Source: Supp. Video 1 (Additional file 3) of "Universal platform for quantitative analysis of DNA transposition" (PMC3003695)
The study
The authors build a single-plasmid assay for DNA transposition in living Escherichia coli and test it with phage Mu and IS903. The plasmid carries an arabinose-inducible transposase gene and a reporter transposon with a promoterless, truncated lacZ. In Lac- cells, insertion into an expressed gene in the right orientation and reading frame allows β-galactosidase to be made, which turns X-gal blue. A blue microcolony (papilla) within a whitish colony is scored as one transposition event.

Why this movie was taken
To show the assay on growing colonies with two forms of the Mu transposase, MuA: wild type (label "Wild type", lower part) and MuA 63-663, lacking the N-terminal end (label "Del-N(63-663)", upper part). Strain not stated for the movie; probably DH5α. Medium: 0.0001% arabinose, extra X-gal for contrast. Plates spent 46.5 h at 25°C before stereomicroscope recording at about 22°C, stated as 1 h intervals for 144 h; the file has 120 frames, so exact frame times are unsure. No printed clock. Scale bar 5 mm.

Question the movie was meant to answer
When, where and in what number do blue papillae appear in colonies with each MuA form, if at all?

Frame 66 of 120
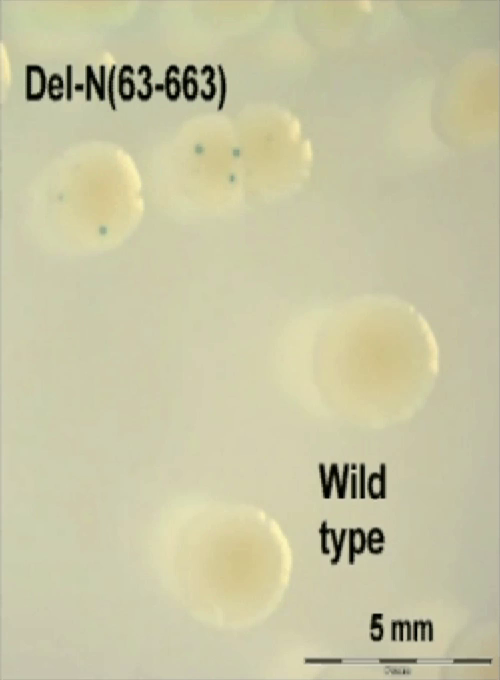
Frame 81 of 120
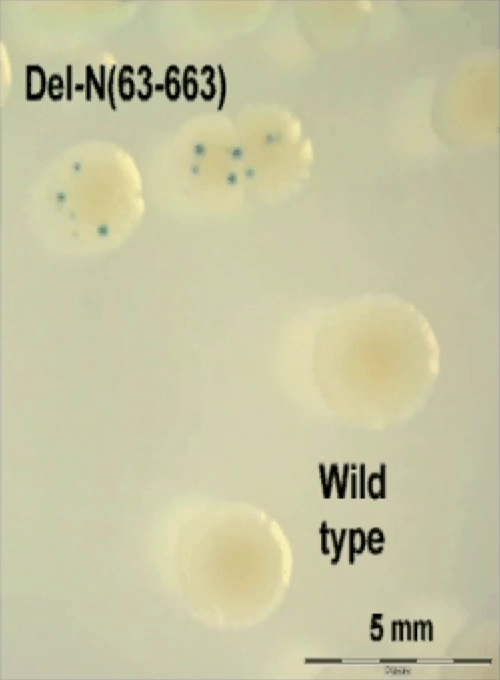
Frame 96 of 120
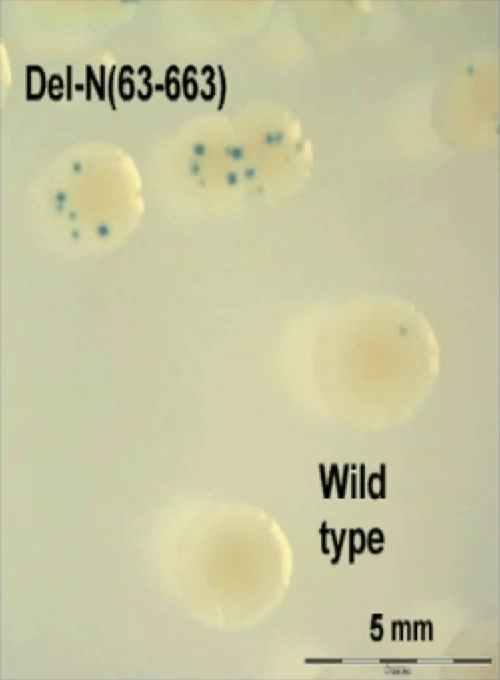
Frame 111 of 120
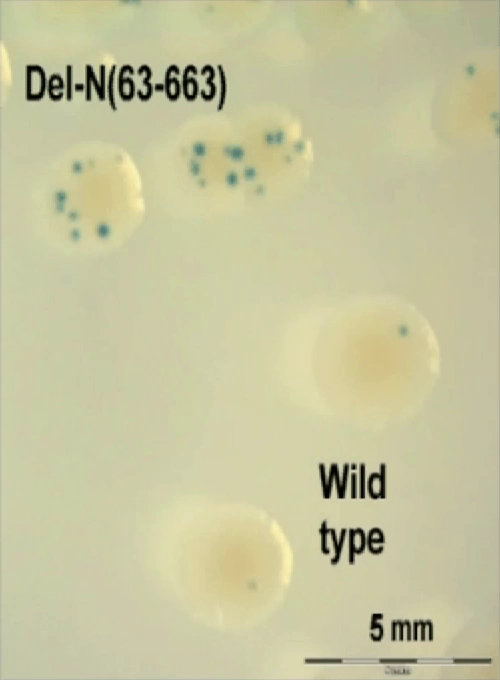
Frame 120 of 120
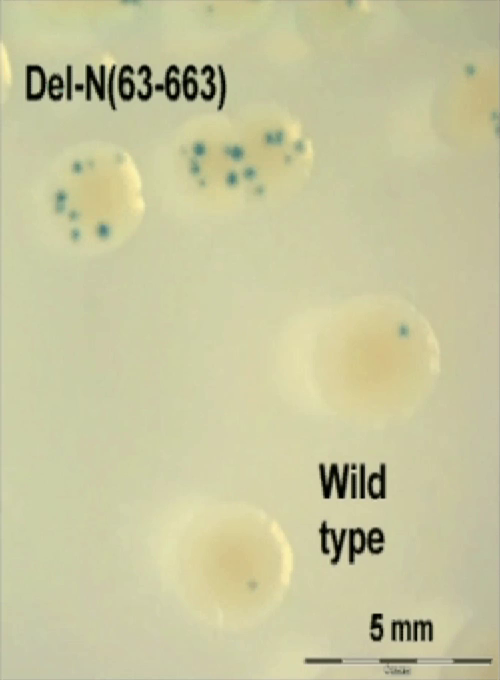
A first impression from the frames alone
Late-emerging papillae mature more slowly than the first ones. Seen: the first papilla at the lower margin of the isolated Del-N colony goes from just visible (about frame 55) to dark and large by frame 79. A small papilla in the same colony that is just visible near frame 76-79 is still smaller and paler at frames 103-106, a similar age. The wild-type spot that emerged near frame 101-103 is still greyish at frame 120, whereas the first Del-N papilla was distinctly blue after a similar wait. Inference: the capacity for outgrowth or dye production falls as the colony ages, or each insertion makes a fusion of different strength. Either would make late events undercounted and would bias any comparison in which one form starts later.

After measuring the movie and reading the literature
Later blue spots colour up more slowly
In one movie of E. coli colonies where each blue spot reports a jumping-gene insertion, all 11 later spots that could be measured cleanly were paler than the first spot was at the same age, but the movie cannot tell whether the colony's age or the insertion itself is the cause.

Each blue papilla is a clone in which Mu inserted lacZ into an expressed gene. The first reader noticed that late papillae stay pale for their age. The observation holds; its cause stays open.

I measured red absorbance of 23 papillae against the surrounding colony; 19 are free of neighbours. The first one in the isolated Del-N colony crosses detection at frame 55 and reaches 0.173 OD seventeen frames later. All 11 clean spots appearing after frame 70, wild type included (n=2), were paler than that at the same age. Onset and initial slope correlate at rho -0.90 (95% -0.96 to -0.74), and in each of two Del-N colonies. Noise is 0.0026 OD, pixels are not clipped, and 0 of 5000 shuffles through the same detector gave so strong a trend.

The result is weaker for total dye: -0.60 to -0.77. One late spot, C3, had the highest total at that age, though its fit is broad and in a crowded colony. The grey hue of the late wild-type spot is not diagnostic.

The experiment that would settle the cause, recovering papillae and assaying enzyme, is not possible here. I simulated the main rival, in which all clones start together and differ only in fusion strength: it gives rho -0.90 as well. So the correlation cannot be used as evidence of ageing. What leans towards ageing is that peak darkness follows frame number better than papilla age (R2 0.64 vs 0.34; bootstrap excludes zero) and that a straight decline fits better than a simple common-start law. What leans against is that total dye does not separate these models, and older papillae keep gaining dye until about frame 105. Papillae start when colony edges have nearly stopped and the standard medium has 0.05% lactose, so growth on leftovers is plausible but inferred. I put ageing at 0.45 and fusion strength at 0.35. Both wild-type spots are somewhat faster than the Del-N line, so nothing is claimed about transposase form. Undercounting was not measured.

The source paper counts papillae and never follows one; all six figures were opened, and Fig. 5 shows mixed sizes without comment. The explanations are in print: PMC12539621 says early-arising papillae likely have better access to nutrients, or differ in LacZ expression, and PMC6954556 says lactose makes late events visible. What is left is a graded curve for 19 Mu papillae from one movie.

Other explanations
1. Fusion strength sets both late appearance and slow staining. For: simulation reproduces the trend in full; spot identity explains integrated dye as well as time does; log rate near threshold falls with onset (rho -0.89). Against: straight line fits better than the simple common-start law. About 0.35. 2. Fusion strength independent of birth time: predicts slow early spots; 0 of 8 clean early spots were below 0.124 at +17, 0 of 5000 shuffles reach the trend; the overlapping B2b (onset 72) is a possible exception. Below 0.05. 3. Detection threshold for linear accumulation: insufficient, about 0.03. 4. Local competition: distance to nearest older papilla vs slope rho 0.53, p 0.051, n=14, confounded with time; radius -0.18, p 0.53. About 0.1. 5. Uneven frame timing (144 h stated, 120 frames): no sign in smooth increments, cannot make old and new spots differ in the same frames; about 0.02.

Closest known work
PMC12539621 (opened) is nearest: a lacZ papillation assay in E. coli; notes a range of papilla sizes and stain intensities, says early-arising papillae likely have better access to nutrients, and gives LacZ expression differences as the alternative, with in-frame ATG enrichment. Same: both explanations. Differs: CRISPR adaptation, no single-papilla time course in the passages read. PMC6954556 (opened): lactose lets late transposition events become visible, so missed late events are already recognised; Hsmar1, end-point counts. PMC3362531 (opened): same MuA assay, numbers only in the passages read. Left as new: a time-resolved, graded slope-versus-onset relation for 19 Mu papillae in one movie.

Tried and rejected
Threshold-bias shuffle; other thresholds, back-extrapolated onset, overlapped spots in and out; hue at matched darkness; age, calendar and spot models with cluster bootstrap, undecided for integrated dye; fusion-only simulation, which could not be rejected; radius; automatic colony-edge tracing, too noisy, kymographs used instead. My earlier wording that birth time matters more than transposase form is withdrawn: 2 wild-type spots, both faster than the Del-N line.

